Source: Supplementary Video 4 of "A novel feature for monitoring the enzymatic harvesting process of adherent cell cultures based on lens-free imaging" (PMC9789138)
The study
The authors use a compact lens-free microscope inside a 37 °C incubator to film adherent human periosteum-derived mesenchymal stem cells (hPDCs) during enzymatic harvesting, and develop an automated image measure of cell detachment. They compare seven donors, culture times of 3, 5 and 7 days, and standard or five-fold diluted enzyme (TrypLE Express).

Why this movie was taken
It is a visual check of the method for choosing when to stop the enzyme. It shows donor 2, cultured for 3 days in a 6-well plate, with undiluted TrypLE. No stain is used. Left: reconstructed phase image (equivalent to phase contrast). Middle: reconstructed intensity image (equivalent to bright field). Right: software-computed percentage of detached cell regions (black) against harvesting time, with the 92.5% threshold as a green line. Image titles are black and are set to turn green once the threshold is reached. One image every 20 s, over about 20 min. No scale bar.

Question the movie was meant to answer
How do the cells and the computed measure change during enzyme treatment, and does the chosen threshold match what is seen in the images?

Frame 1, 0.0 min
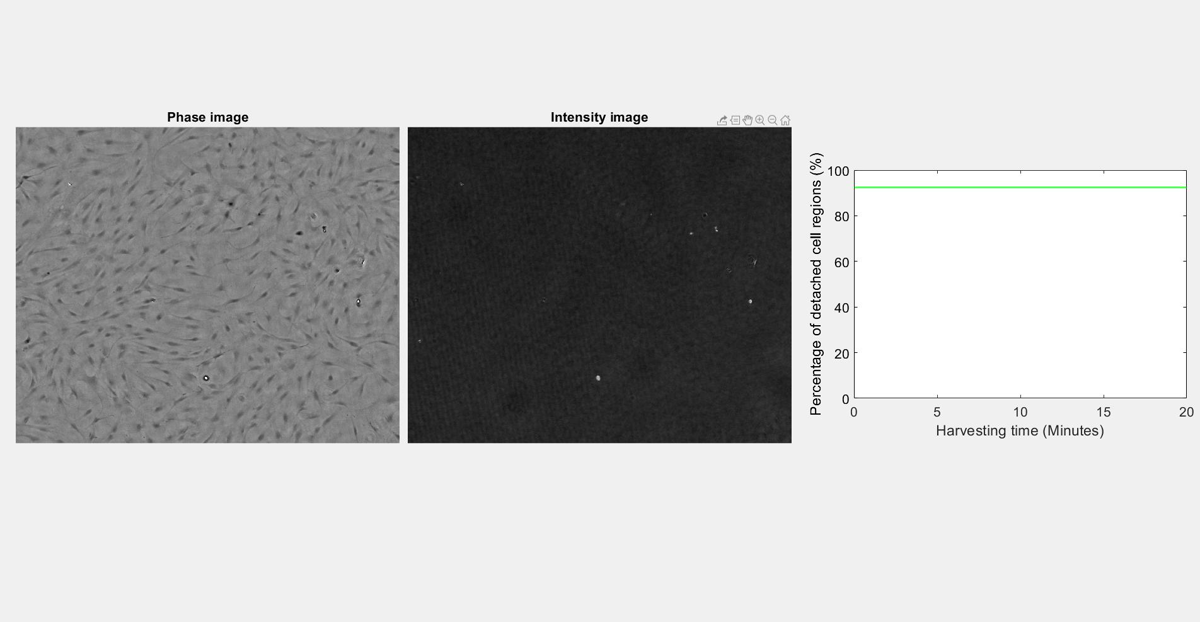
These periosteum-derived mesenchymal stem cells are still firmly attached and spread, so detachment has not visibly begun. In the phase image they form a dense layer of flat, elongated cells, with neighbours aligned in swirling streams, as fibroblast-like cells commonly do when crowded. The same layer is almost invisible in the intensity image, because thin, transparent cells barely focus or scatter light. The few bright spots there are probably cells already rounded, whether dividing, dying or loosely attached; some may be debris.

In adherent cells generally, integrins grip matrix proteins such as fibronectin and vitronectin adsorbed on the plastic, and focal adhesions couple them to contractile actin bundles. A spread cell is therefore held under tension. TrypLE, a recombinant trypsin-like protease, cuts proteins after lysine and arginine. Its likely targets here are the matrix, exposed adhesion proteins and cell–cell contacts. As anchors fail, actomyosin tension should pull each cell inward and round it up before it comes loose.

The experiment asks how quickly and uniformly that happens, and whether 92.5% computed detachment is a sensible point to stop the enzyme, since overexposure can damage surface proteins and viability. No detachment curve is plotted yet, so this spread layer serves as the baseline.

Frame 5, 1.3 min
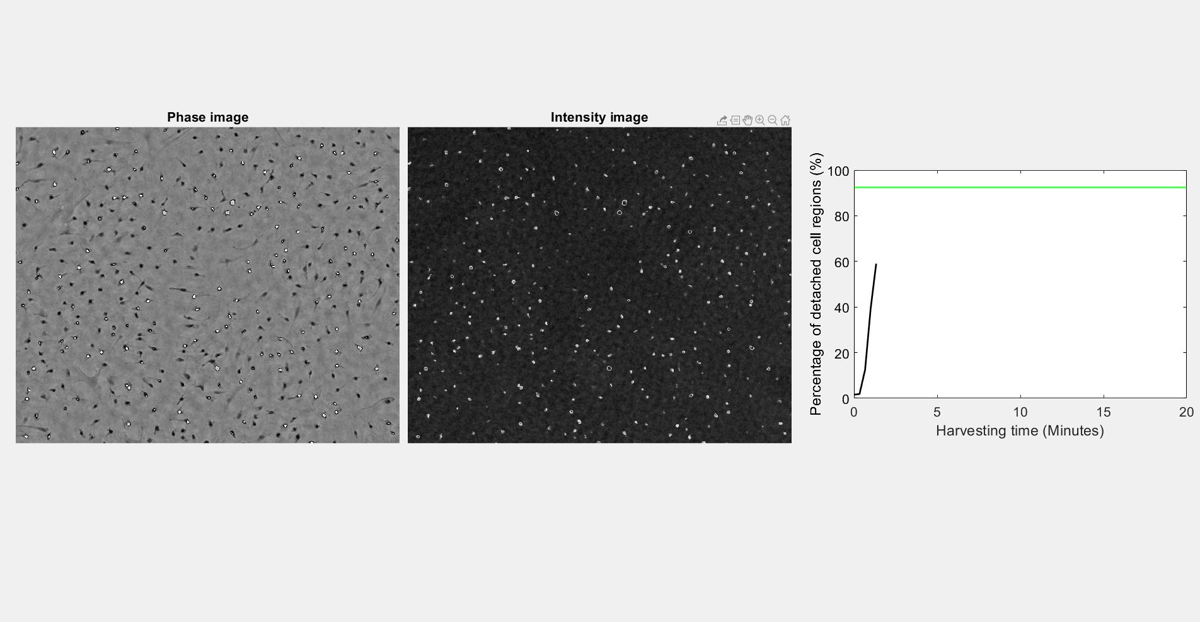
The cells are losing their grip and pulling inward, and most do so within about a minute. The layer barely responds for the first 20 s. Then cells across the whole field shorten from spindles into compact, thick bodies, which now focus enough light to show as bright spots in the intensity image. Such speed fits the release of stored cytoskeletal tension, probably with continued myosin contraction, once too few anchors remain. The short lag suggests that adhesions must be weakened past a critical point. TrypLE Express also contains EDTA, so loss of the divalent cations needed by integrins and cadherins probably helps the protease.

The computed measure rises from about 2% to 12%, 39% and then 59%, steepest between 0.7 and 1.0 min. Cells differ in timing: some are already round, while others keep tapered tails, probably held by their last adhesions. Several early rounders stay almost in place, so "detached" here largely means rounded, not necessarily floating free.

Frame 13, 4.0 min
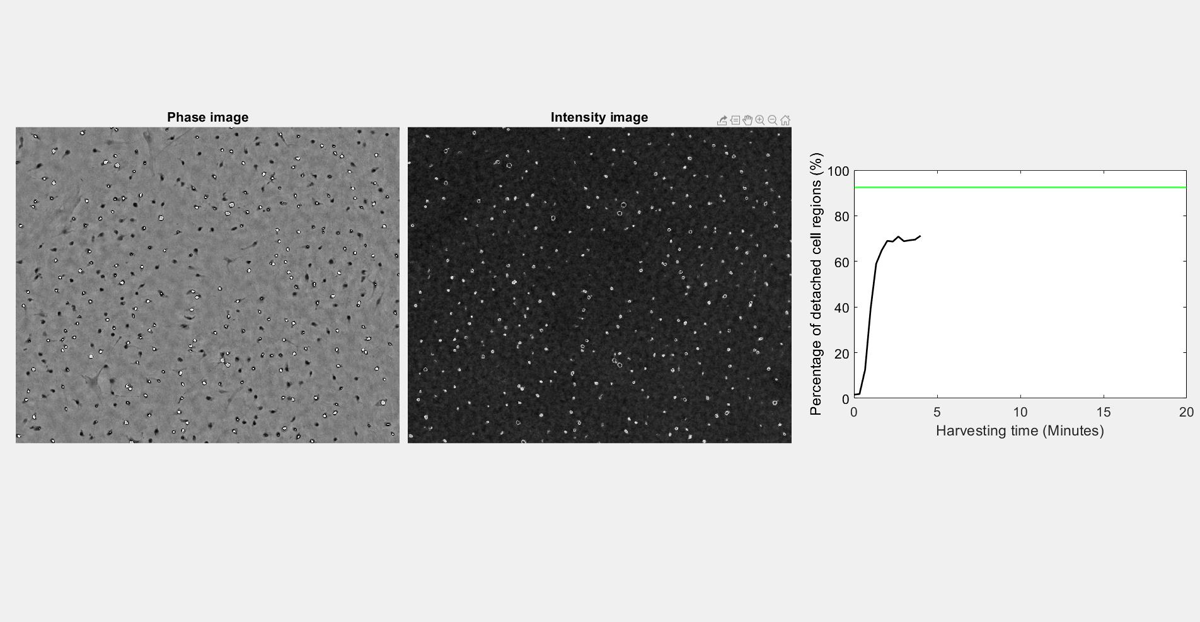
The fast collapse has largely finished, and the culture has entered a slow phase with most cells rounded but few visibly moving away. The computed measure climbs from 59% to about 69% by 2.0 min, then stays at 69–71%; its small dips are too slight to mean that cells are re-attaching. Many bodies are now more compact, with fewer long tails, and more show bright centres in the phase image, probably because rounding has made them thicker.

Most cells keep their positions, so they are either still tethered or simply resting on the plastic. Tension can round a cell quickly once most anchors fail, but freeing it requires cutting the last adhesions and retraction fibres, which is probably slower. The remaining elongated cells may have stronger adhesions or more protective matrix. Alternatively, the plateau may partly reflect how the software scores rounded but incompletely released cells. Either way, rounding alone has not reached the 92.5% threshold.

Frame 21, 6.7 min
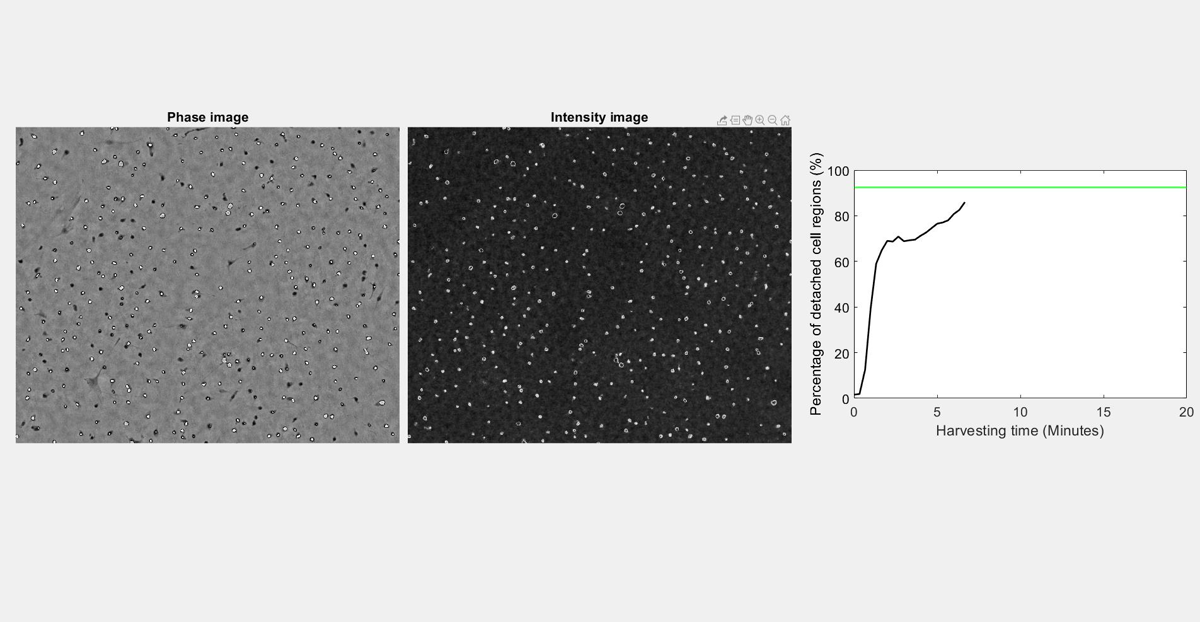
The cells have left the plateau and entered a second, slower wave of release, in which the holdouts round up and already contracted cells become more nearly spherical. The computed measure climbs from 71% to about 77% by 5.3 min, slows briefly, then reaches about 86%, still below the threshold. In the phase image fewer cells keep angular bodies or tapered tails, and in the intensity image more appear as small, crisp rings, as expected of compact, near-spherical cells, though a slight lift from the focal plane could add to this.

Continued proteolysis is probably cutting the most resistant adhesions and retraction fibres, letting cortical tension smooth each cell into a ball. The renewed rise argues against a fixed scoring ceiling at 70%; the plateau more likely reflects incompletely released cells. Most cells still hold their positions, so the images cannot tell freed cells resting on the plastic from weakly tethered ones. A few elongated cells remain.

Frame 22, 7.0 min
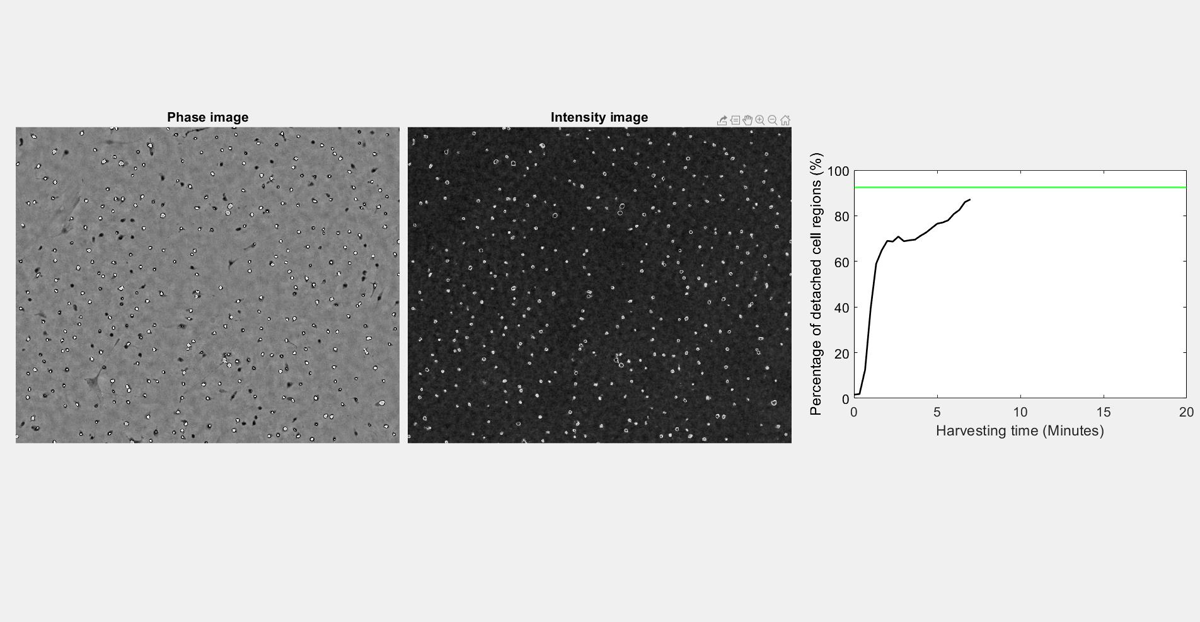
The slow release continues, but these 20 s bring little visible change: the computed measure edges from about 86% to 87%, a smaller step than the one before, and still short of the threshold. One small step cannot show that the second wave is ending.

Nearly every rounded cell keeps its place, so neither drift nor lift-off is carrying cells away. The holdouts persist, including a few spindle-shaped cells and one whose rounded body still trails a long, thin tail. That cell suggests that the body can contract while a distant attachment holds, with the tail probably a retraction fibre or trailing process that the protease has not yet freed. Remaining progress therefore probably depends on a small, resistant minority of cells and attachments, rather than on the whole layer.

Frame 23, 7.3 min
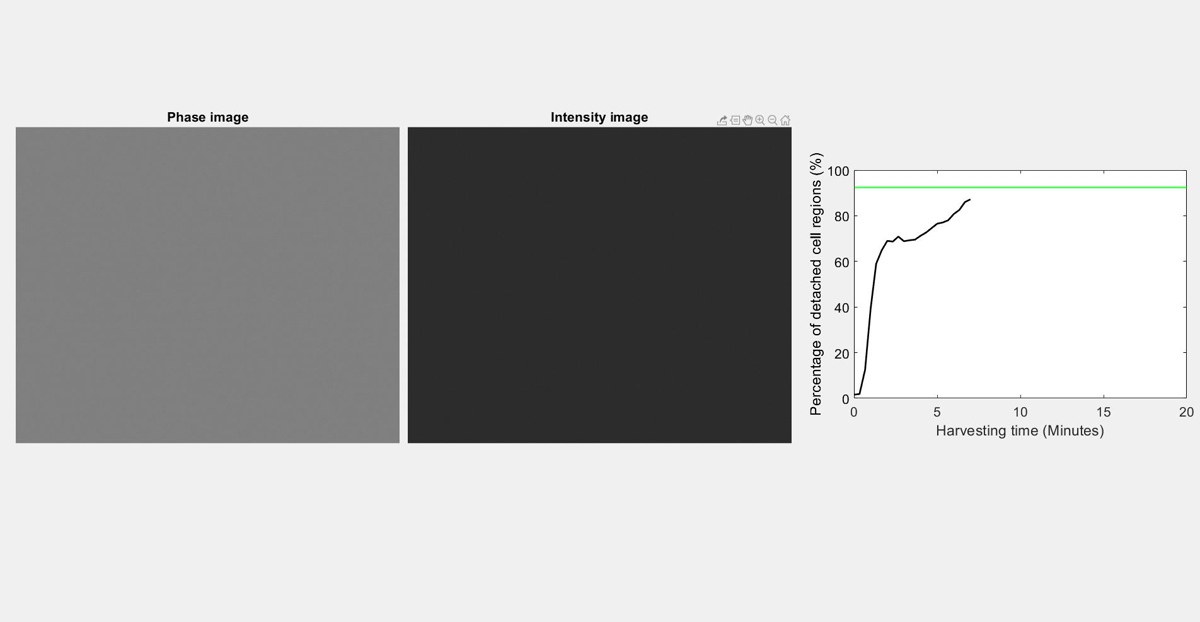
The state of the cells cannot be read at this time point, and the blank images are not evidence that the culture has lifted off. Rounded cells, resistant spindles and even the fine background texture all vanish together from both the phase and intensity images. The detachment curve also gains no new point and still ends at about 87%.

Detachment should not look like this. The holdouts were releasing one by one over minutes, and freed cells are slightly denser than medium, so they would tend to drift or settle while still scattering light. A sudden wash could remove loose cells, but would be unlikely to clear the anchored ones and the background texture too. A failed exposure or reconstruction is the more likely cause.

Proteolysis presumably continued on the last adhesions during these 20 s, but the threshold has not been shown to be reached. The next readable image should show whether cells kept their positions through the gap.

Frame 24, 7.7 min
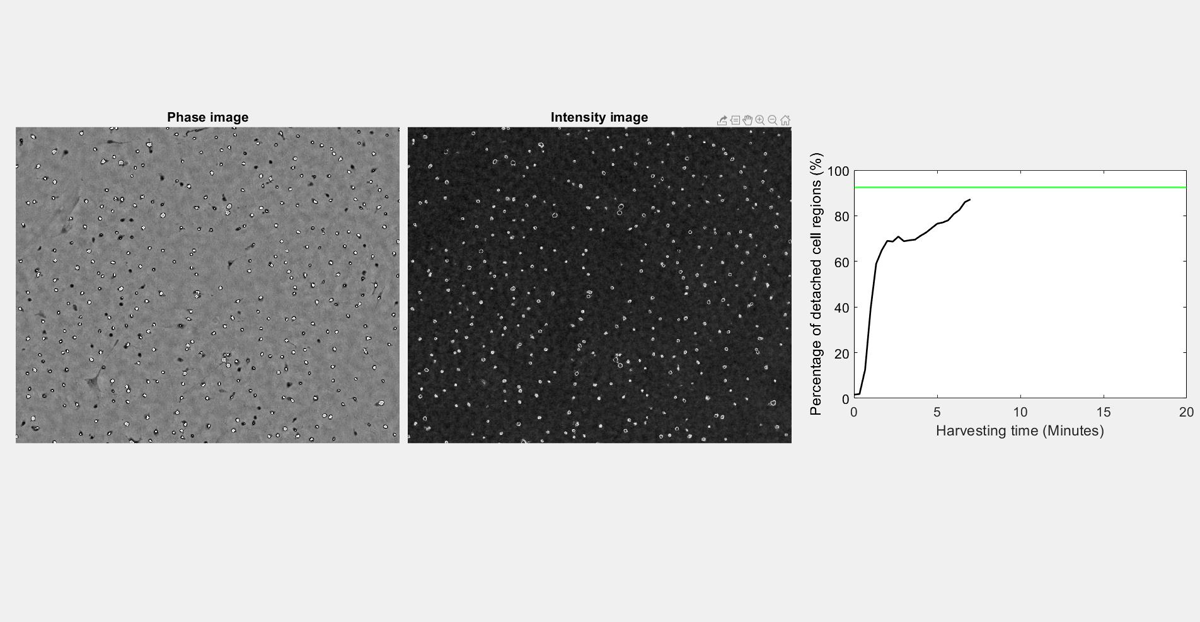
The cells are still on the plastic, mostly rounded and in the places they held before the gap, so the blank images at 7.3 min were a failed exposure or reconstruction, not lift-off. About 94% of them lie within a third of a cell width of a position occupied at 7.0 min. Freed cells could not have left and resettled in the same arrangement, and the background texture is back too.

Most cells appear as small bright spots or closed rings in the intensity image, as expected of near-spherical bodies under cortical tension. A few rings are larger and more open, which could mean bigger cells or cells lifted slightly out of focus. Some rounded cells touch in pairs or small groups, either by chance or through remaining cell–cell contacts. A few spread or elongated cells persist in the phase image, so some anchors probably still resist the protease.

The curve still ends at about 87%, perhaps because the missing value breaks the line, so progress since 7.0 min cannot be read from it. The title remains black, and the threshold is not reported as reached.

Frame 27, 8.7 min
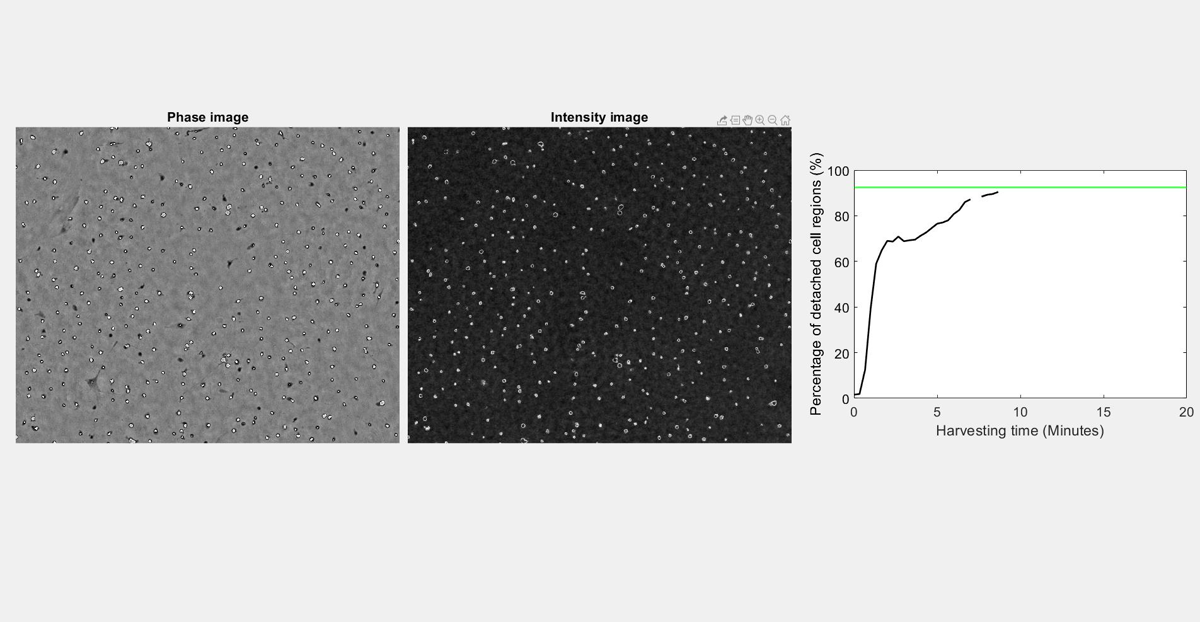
The second wave of release is tapering off, as expected when most cells have already rounded and only the most firmly held remain. The computed measure resumes at about 88–89% at 7.7 min and reaches about 90–91% by 8.7 min. That is roughly 2 points per minute, against about 6–7 between 5.3 and 6.7 min. The restarted curve also confirms that the gap was one missing measurement, and that release continued through it at this slower rate.

Nearly every rounded cell, including the touching pairs and small clusters, keeps its place. Freed cells can simply rest on the plastic in still medium, so this does not show that they are tethered. Two unusually broad cells resist most clearly. One, toward the lower left, is a large star-shaped cell whose body is slowly drawing in around two remaining long processes; it is now thick enough to show as a growing diffuse patch in the intensity image. The other, toward the upper left, stays very flat and spread around a darker spot, probably its nucleus. A broader footprint probably gives such cells more adhesions or matrix to cut, though they could also be a distinct, strongly adherent cell state. The culture is about 2 points short of the threshold.

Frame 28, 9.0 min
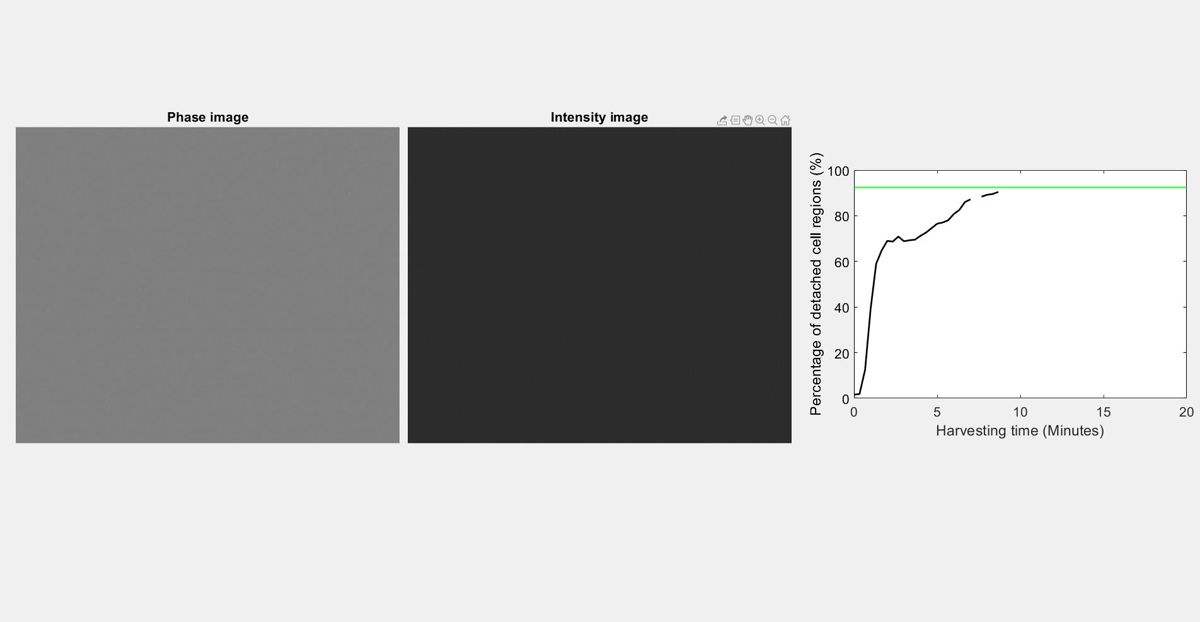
The cells cannot be read at this time point, because a second dropout has blanked both images, just as at 7.3 min. Rounded cells, holdouts and background texture disappear together, and the detachment curve gains no point beyond about 90–91%. The earlier gap ended with the cells still in place, so a failed exposure or reconstruction is again far more likely than sudden lift-off. Loss of loose cells would also be expected to leave the anchored minority and the background texture behind.

The enzyme presumably keeps cutting the last resistant adhesions meanwhile. If the recent pace of about 2 points per minute held, these 20 s would add less than 1 point, leaving the culture just short of 92.5%. That is an extrapolation: the threshold has not been shown to be reached, and the titles remain black. The next readable image should show whether the few spread cells have let go.

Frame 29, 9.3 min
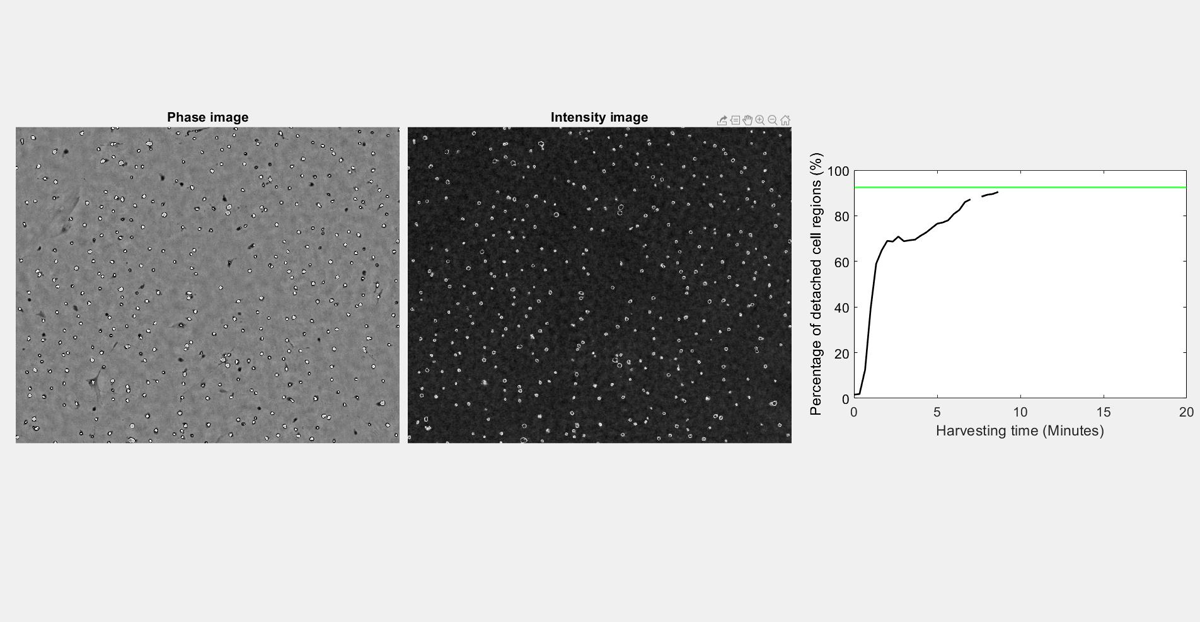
The rounded cells are still resting on the plastic, so the second blank was also an imaging dropout rather than lift-off. The full field of compact bodies returns with its background texture, and almost every cell lies where it was at 8.7 min, touching pairs and small clusters included. Cells that had truly left could not have resettled in this arrangement.

Nearly all cells now appear as small bright spots or closed rings in the intensity image, as expected of bodies rounded by cortical tension with few anchors left to oppose it. The broad star-shaped cell toward the lower left has begun to give way: its intensity patch has sharpened into a compact spot, and its phase centre has turned bright for the first time, as other cells did when they thickened. Its two long processes are still stretched out, so the body is probably contracting while distant adhesions hold. The flat cell toward the upper left remains spread.

The curve still ends at about 90–91%, with the missing value again interrupting the line, and the titles remain black. Whether release advanced during the gap cannot yet be judged from it.

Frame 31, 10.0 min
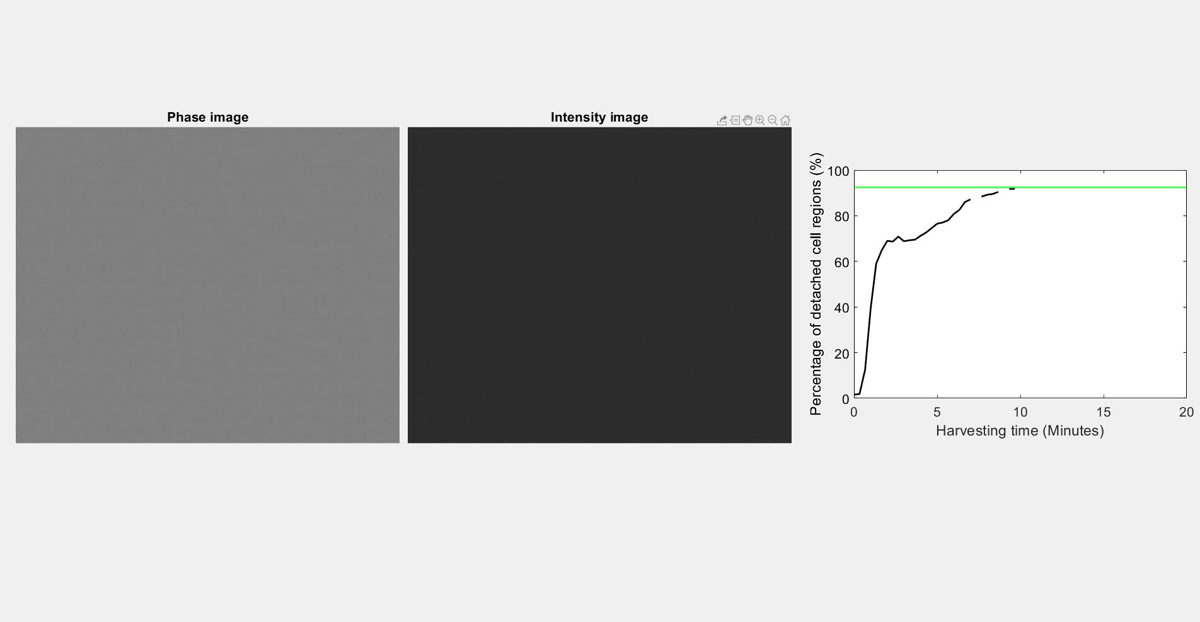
The culture has come to the edge of the threshold on its last slow releases, and the state of the cells at 10.0 min cannot be read because a third dropout blanks both images. The last measured points, at 9.3–9.7 min, sit at about 92%, just under 92.5%, and are nearly flat. From 90–91% at 8.7 min, that fits the earlier pace of about 2 points per minute or slightly less, so release continued through the 9.0 min gap.

At 9.7 min the rounded cells, touching pairs and small clusters were still in place. The star-shaped cell toward the lower left kept its newly thickened body and its two long processes, and the flat cell toward the upper left was still spread. With so few holdouts left, each release adds little to the measure; the enzyme is probably working on the most resistant adhesions. Rounded cells resting in place also show that about 92% "detached" does not mean cleared from the plastic. The titles remain black.

